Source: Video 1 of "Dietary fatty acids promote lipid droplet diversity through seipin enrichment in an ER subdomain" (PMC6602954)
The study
The authors examine SEIP-1, the C. elegans version of seipin, an endoplasmic reticulum (ER) membrane protein linked to lipid droplets, the cell's fat stores. They ask where it sits in the cell and what it does to droplets, in worms and in cultured mammalian cells.

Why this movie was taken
It is the live-imaging part of the mammalian-cell work. COS7 cells stably express low levels of worm SEIP-1 fused to Venus (green) and mRuby::LiveDrop, a marker of forming lipid droplets (shown in magenta). Cells were given oleic acid, a fatty acid that drives droplet growth, for 1.5 h before filming on a spinning disk confocal microscope. There is one merged panel. The text gives 30-s intervals for 1 h; the printed clock runs from 0:00:00 to about 1:10:24 over 120 frames (about 35 s per frame). Clock zero is presumably the start of filming, not of oleic acid addition. Scale bar 3 µm.

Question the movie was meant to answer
How do the distributions of SEIP-1 and of the LiveDrop marker change over time during oleic acid loading, and how do they relate to each other?

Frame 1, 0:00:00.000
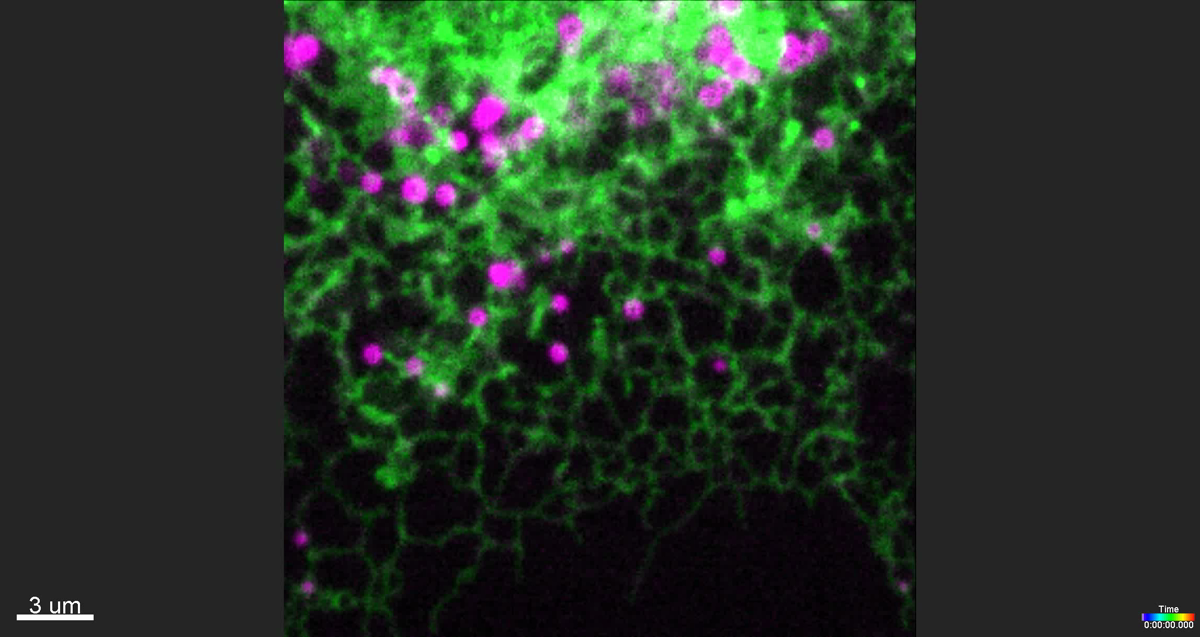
This is the endoplasmic reticulum (ER) of a COS7 cell turning a fatty acid load into stored fat. In mammalian cells generally, oleic acid is activated and esterified to triacylglycerol by ER enzymes; the oil collects between the membrane leaflets and buds toward the cytosol as a droplet wrapped in a phospholipid monolayer. Seipin sits at ER–droplet contacts and helps droplets form and grow. LiveDrop, a membrane hairpin, can move from the ER onto that monolayer, so it marks droplets as they emerge. The experiment asks whether worm SEIP-1 stays spread through the ER or becomes enriched around some droplets as loading continues.

After 1.5 h in oleic acid, storage is well under way. LiveDrop is already concentrated on many round droplets, mostly about 0.5–1 µm across, with little visible in the surrounding ER. SEIP-1::Venus still traces the whole ER, from dense membrane, probably perinuclear, to a thin peripheral network of tubules and three-way junctions. Most isolated droplets show little SEIP-1 around them, but a few small ones, and a ring-like one in the dense region, carry both signals. That overlap could be early SEIP-1 enrichment or simply ER lying against or out of focus over the droplet; later frames must separate these.

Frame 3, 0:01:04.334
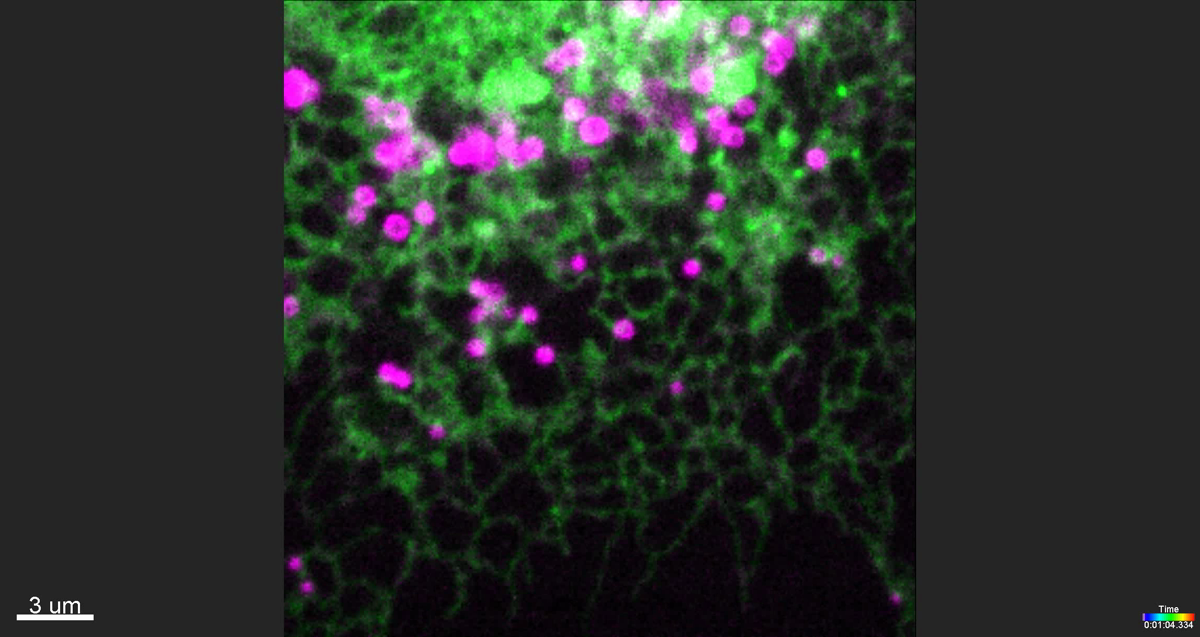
The ER and its droplets are mainly rearranging in this minute, with no clear new round of droplet formation. Droplets and much of the network shift together by about 1 µm toward the thin periphery, suggesting cell or sample movement, but neighbours also move relative to each other. Two separate droplets come to lie side by side without visibly fusing, and a compact LiveDrop patch opens into a loose cluster, so it probably held several droplets. At the outer margin, SEIP-1-labelled tubules reach farther into formerly empty cytoplasm; in other cells, such extension follows microtubules and motors.

SEIP-1 remains mostly ER-wide, with no general enrichment on droplets. One small peripheral droplet loses its overlap, fitting ER passing across it, whereas the ring-like droplet and a small one on the opposite side keep some as they move, so a real association remains possible there. Within the dense ER, though, SEIP-1 already fills at least two compact masses about 2 µm across that lack LiveDrop rims; these are probably folded or stacked ER. The dimmer Venus network may reflect bleaching or focus rather than SEIP-1 leaving the ER.

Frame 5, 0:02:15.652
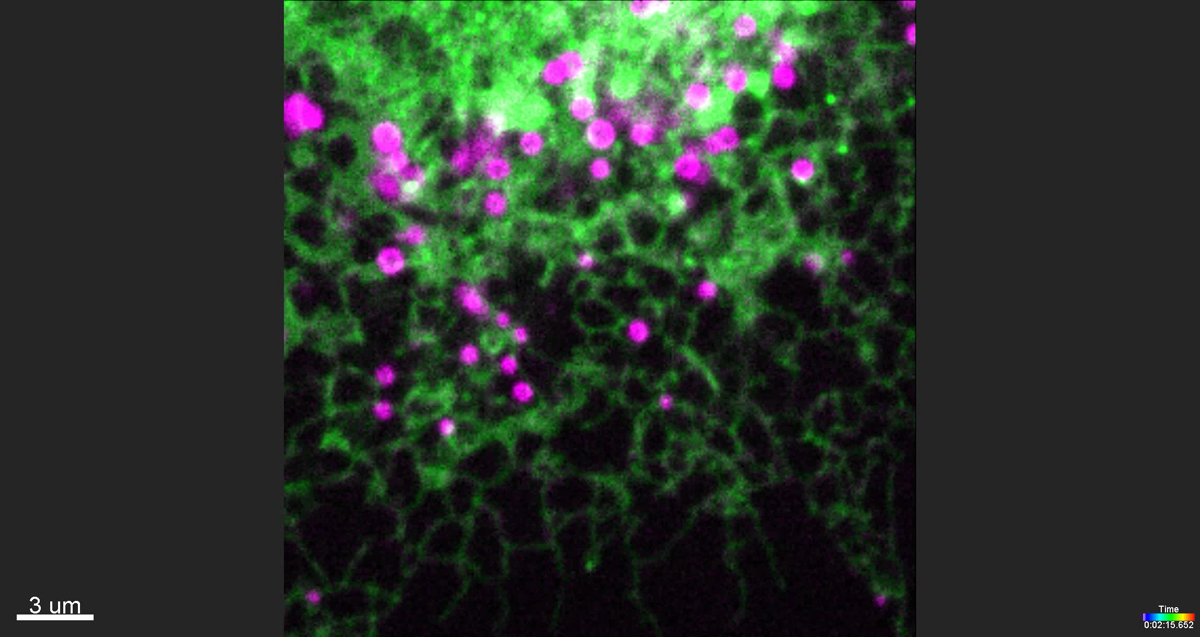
The droplets are now being moved and sorted as separate organelles while the ER remodels around them. The pair that lay side by side comes apart, about 1.5 µm between centres, so that contact was docking rather than fusion. The loose cluster strings out into single droplets, and the large LiveDrop patch deeper in the cell gives way to a dim haze and discrete droplets. Some droplets probably left the focal plane. Motor transport or pulling by attached ER could drive this; without labelled microtubules, the movie cannot say which.

The network's polygons redraw within each half-minute, and tubules still probe the margin.

SEIP-1 remains ER-wide. The small droplet opposite keeps its overlap, while a peripheral one now carries SEIP-1 on one side, suggesting local ER contact, perhaps only a passing tubule. A tiny SEIP-1 ring with little LiveDrop appears among the dispersed droplets; it may be an ER loop. Venus has brightened again in the dense ER, so the earlier dimming was more likely focus than bleaching.

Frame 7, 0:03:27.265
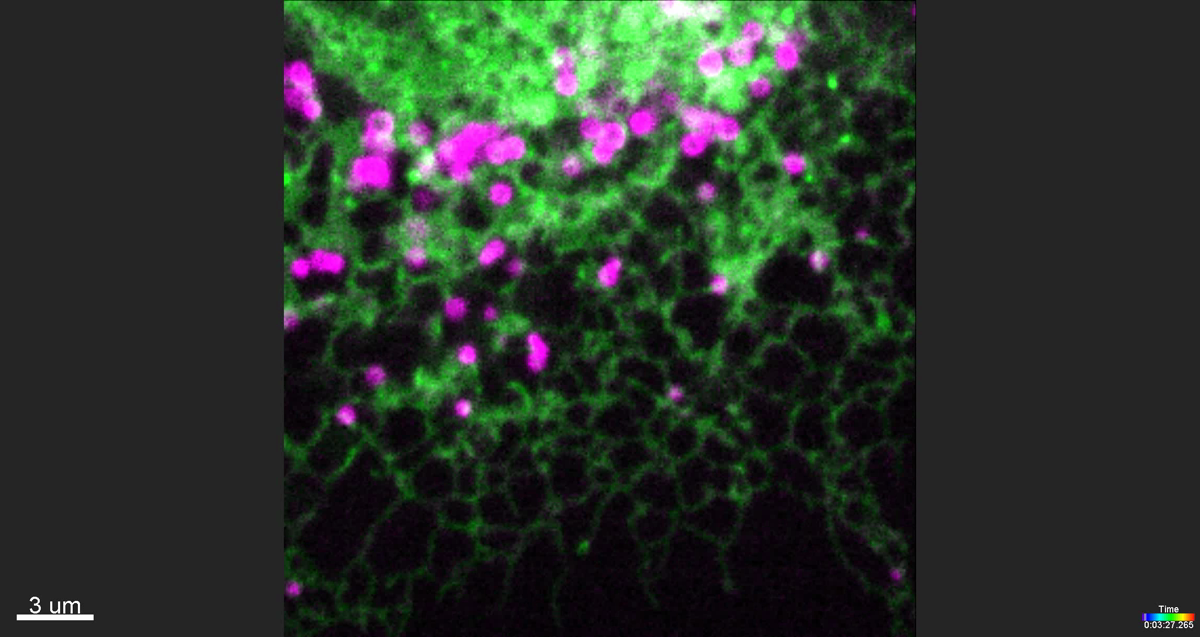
The droplets are now gathering into groups, most clearly along the border between the dense ER and the peripheral network. Several rounded droplets pack into tight clumps there, and the hazy LiveDrop patch becomes a compact, bright cluster, so some of its droplets had probably been out of focus. Farther out, two droplets separate half a minute ago now touch as one elongated body. Given the earlier pair that parted, this may again be docking; fusion would need the two to round up into one larger droplet. A few droplets show LiveDrop as a rim around a dimmer centre, as expected for a protein on the surface monolayer.

The peripheral droplet with one-sided SEIP-1 keeps it while moving, so this is probably a maintained ER contact rather than a passing tubule. The small droplet on the opposite side also keeps its overlap. The tiny SEIP-1 ring, however, opens into an irregular tubule and is lost, favouring an ER loop. Otherwise SEIP-1 stays ER-wide, without general enrichment on droplets.

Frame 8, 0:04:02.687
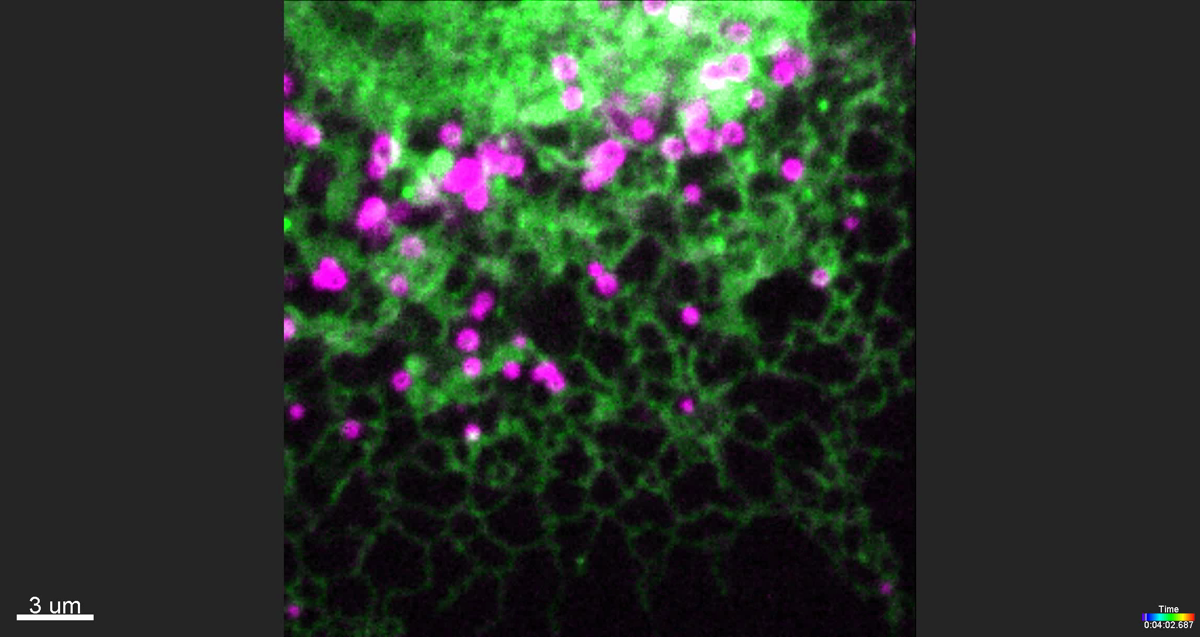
Droplets keep clustering, but still as separate packed organelles rather than by visible fusion. Three droplets lying in a row fold into a compact trefoil, and the large cluster at the dense ER border now shows individual rounded lobes. The elongated body farther out stays two-lobed after another half-minute, favouring docking. Droplets and network have again slid together by roughly 0.5–1 µm toward the periphery, so much of the displacement is probably the cell or sample moving.

SEIP-1's contacts now divide by persistence. The droplet with one-sided SEIP-1 and the small one on the opposite side still carry it, supporting maintained ER association. Two other small droplets, if correctly matched, lose most of their overlap, as expected if ER merely crossed them. Beside the dense ER, SEIP-1 forms a bright crescent along one flank of a droplet, and a compact SEIP-1 patch abuts the large cluster. These may be local enrichment or folded ER; most SEIP-1 remains ER-wide.

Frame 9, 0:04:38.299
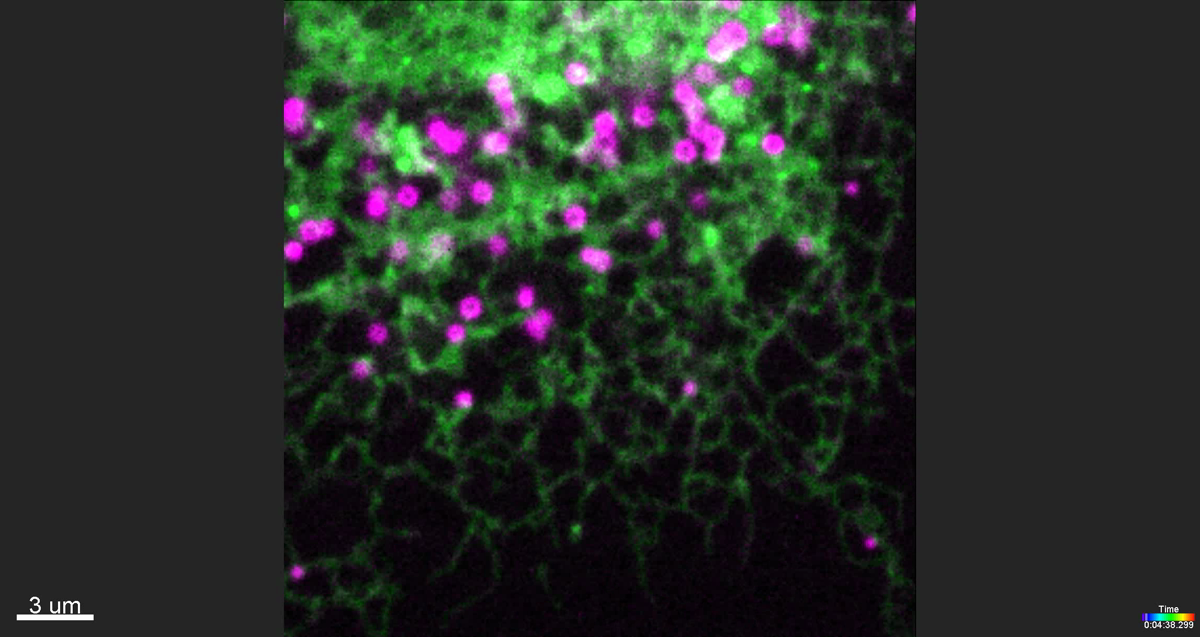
The droplet clusters are loosening, which shows they were packed reversibly rather than merging. The large cluster at the dense ER border breaks into a two-lobed body and several rounded droplets, and the trefoil appears to release one member while two stay together. The elongated body farther out remains two-lobed, so docking still fits better than fusion. Peripheral droplets and much of the network slide back toward the dense ER by roughly 1–1.5 µm, reversing the earlier outward drift. That suggests back-and-forth cell, sample or cytoplasmic movement rather than sustained outward transport.

SEIP-1 stays on the flank of the small peripheral droplet, and the droplet on the opposite side keeps its paler overlap, so these associations survive the reversal. Another small peripheral droplet now gains overlap, which could be new ER contact or a passing tubule. The SEIP-1 patch that abutted the large cluster probably persists as an irregular, elongated body as the droplets disperse, favouring folded ER or a protein-rich ER domain over droplet-bound enrichment.

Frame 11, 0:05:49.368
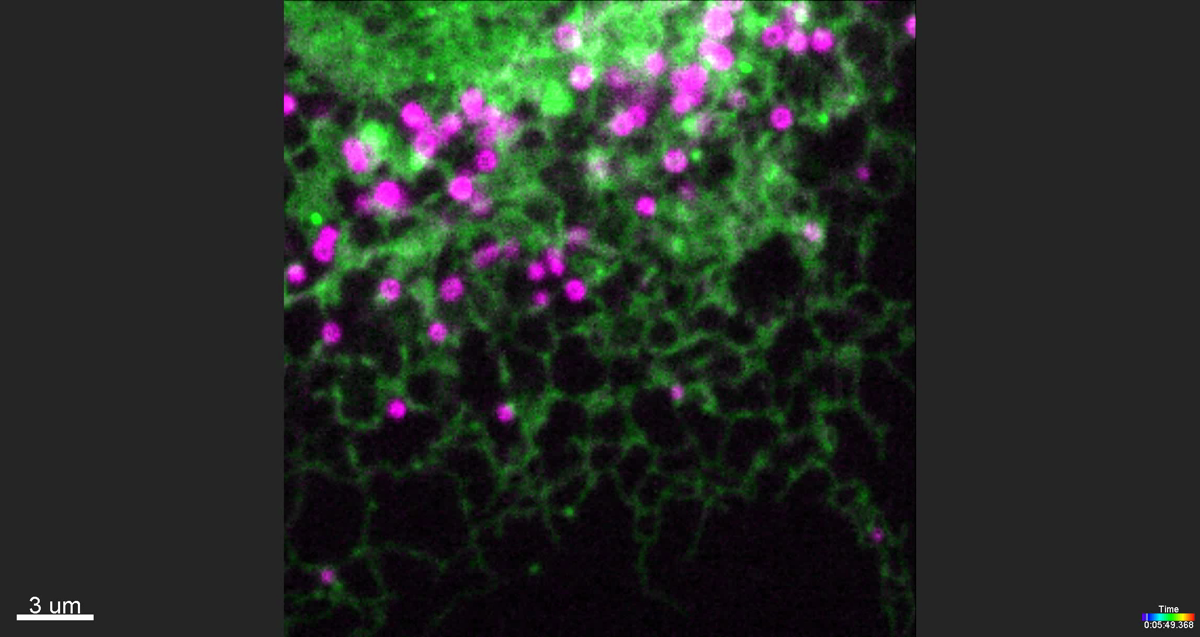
The droplets keep swapping neighbours while the ER remodels around them, with no clear fusion or new round of formation. The pair left from the trefoil separates further, while near the dense ER several droplets gather into a loose chain. A bright LiveDrop clump there appears to resolve into rounded droplets, one with a dimmer centre, as expected of surface-labelled oil stores that touch without merging. Droplets move in different directions, so whole-cell drift alone cannot explain this; motor transport or ER tethering probably contributes.

SEIP-1 remains ER-wide. One small peripheral droplet keeps SEIP-1 on its flank while travelling about 1.5 µm, supporting a maintained ER contact, whereas another loses its overlap within half a minute, fitting a passing tubule. The irregular SEIP-1 patch becomes more rounded beside droplets, and another compact SEIP-1 body and a bright punctum persist with little LiveDrop. These are probably folded ER or protein-rich domains; their presence alone does not show droplet targeting. Some marginal tubules withdraw, leaving wider gaps.

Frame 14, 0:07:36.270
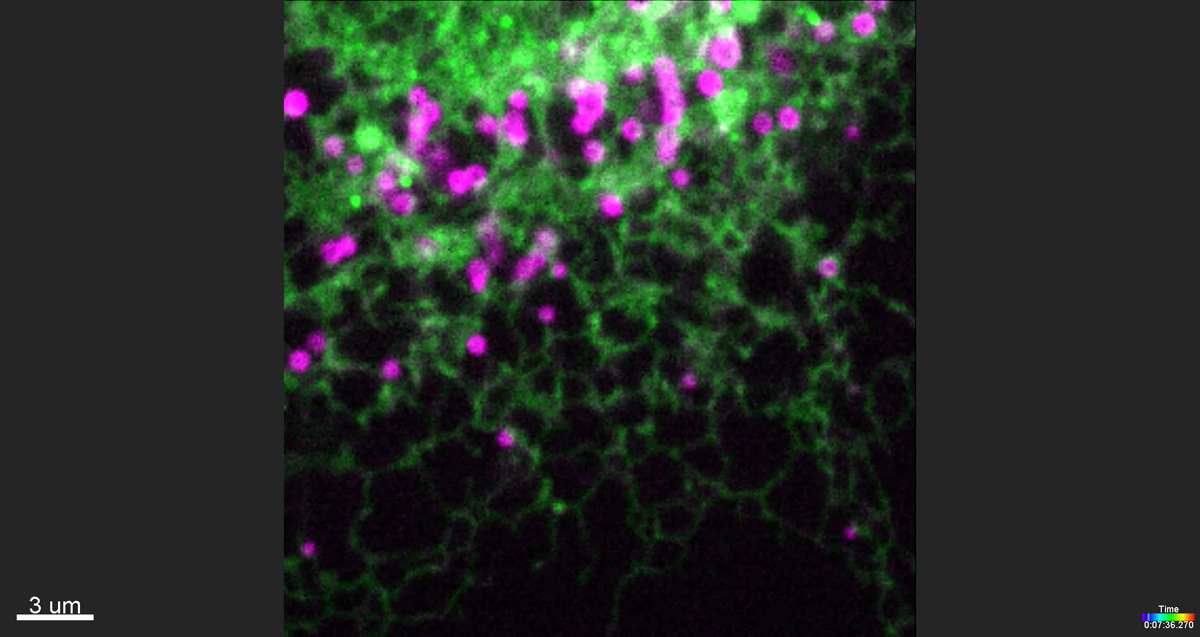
The droplets are now lining up in rows, which suggests they are being drawn along linear tracks or ER strands. Beside the dense ER, droplets already loosely aligned straighten into a column about 4 µm long. Another diagonal row forms nearby but breaks into separate droplets and small clumps within about half a minute. Rows that dissolve this way fit reversible docking. The new column is too tightly packed to exclude some fusion, although no single larger droplet has rounded up. Microtubules could impose such lines in COS7 cells, but none are labelled here.

SEIP-1 stays ER-wide. Two small peripheral droplets, one in each half of the network, still carry it after moving, which strengthens the case for stable ER contact on a few droplets. The rounded SEIP-1 body keeps its shape while its neighbouring droplets move away, favouring an independent ER or protein-rich domain. A second bright SEIP-1 punctum now persists nearby, next to a droplet; it may be a seipin focus or an aggregate.

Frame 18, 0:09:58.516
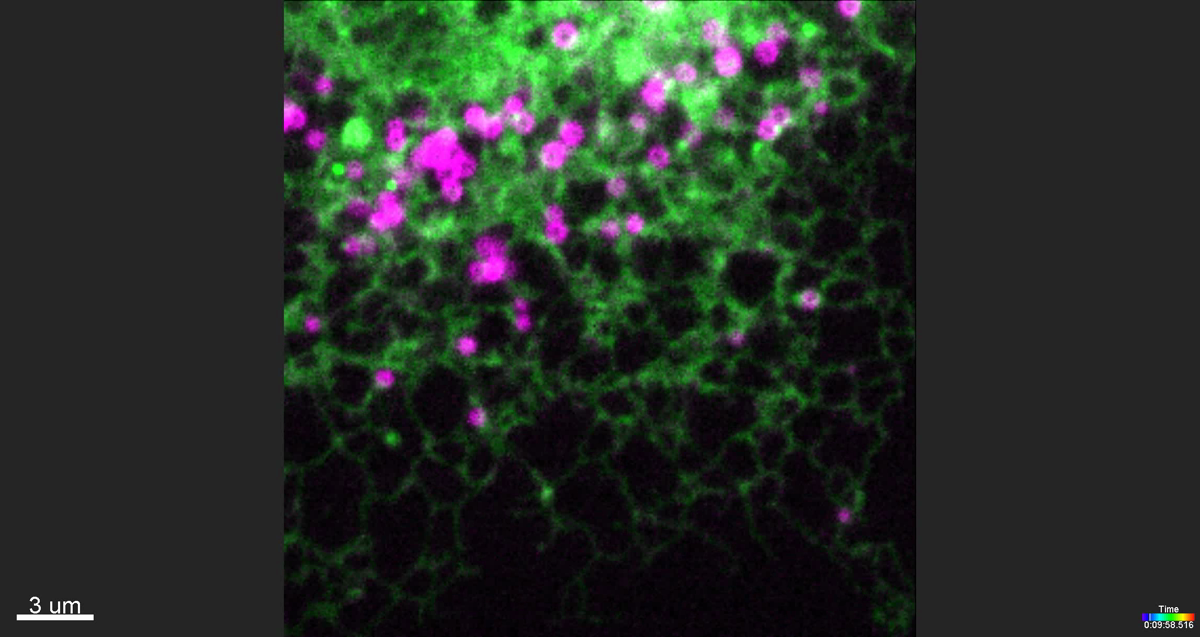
The tightly packed column comes apart into separate droplets within about half a minute, so it was docking and the fusion left open earlier now looks unlikely. The droplets then regroup. At the dense ER border, a hazy LiveDrop patch becomes a bright mass over 1 µm wide that shows several lobes half a minute later. Farther out, a few droplets gather into a second clump. These are probably packed clusters, partly brought into focus from another depth. LiveDrop rims with dimmer centres on several droplets fit oil cores bounded by a labelled monolayer.

Two small peripheral droplets, one in each half of the network, still carry SEIP-1 as they shift, one mostly on its flank, which extends the case for stable ER contact. A third gains and loses overlap, more like passing ER. A SEIP-1 punctum at a peripheral tubule junction persists throughout, and the LiveDrop signal over it rises from barely above that of nearby tubules to a few times their level, though still well below that of a droplet. It could be a seipin focus collecting the first oil of a nascent droplet, or dense membrane that holds both proteins. Most SEIP-1 remains ER-wide.

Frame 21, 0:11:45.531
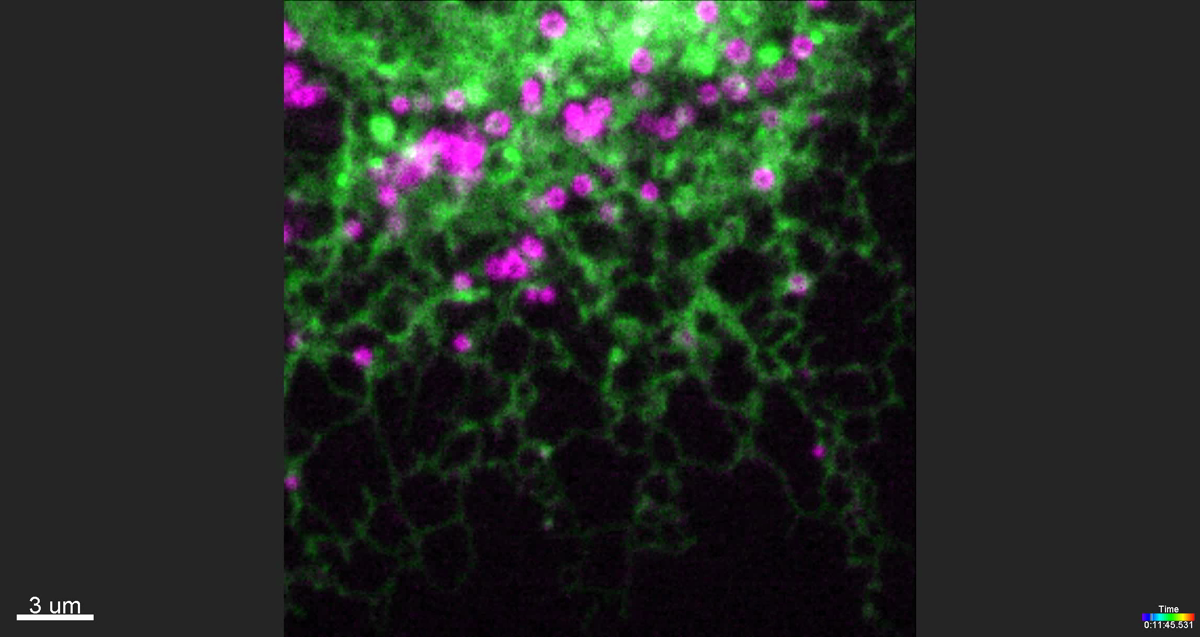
The droplets are still being regrouped rather than merged. The second clump, just outside the dense ER, compacts, then opens into separate rounded droplets that still touch, so it was packed. Closer in, a new three-lobed clump assembles within about a minute, probably from droplets already nearby, while the large border mass spreads sideways.

Movement differs by region: several peripheral droplets and a SEIP-1 punctum travel about 1.5–3 µm inward, while droplets nearer the dense ER shift less. Cell contraction or cytoplasmic flow could do this, with transport adding to it.

SEIP-1 remains ER-wide, and the droplet in the network nearest the dense ER keeps its overlap. Another at the dense ER edge moves outward by roughly 2 µm and carries both signals in successive frames, so it probably joins the few stable contacts. The droplet with flank SEIP-1 shows it only weakly after its inward run, so that contact may be changing or turning out of focus. The junction punctum keeps its SEIP-1 together with LiveDrop well above the level of nearby tubules, which fits a nascent droplet held at a seipin focus; in fly cells, LiveDrop puncta that meet seipin foci are stabilised and begin to grow (PMC5035145). It has not enlarged visibly here, so this remains a guess.

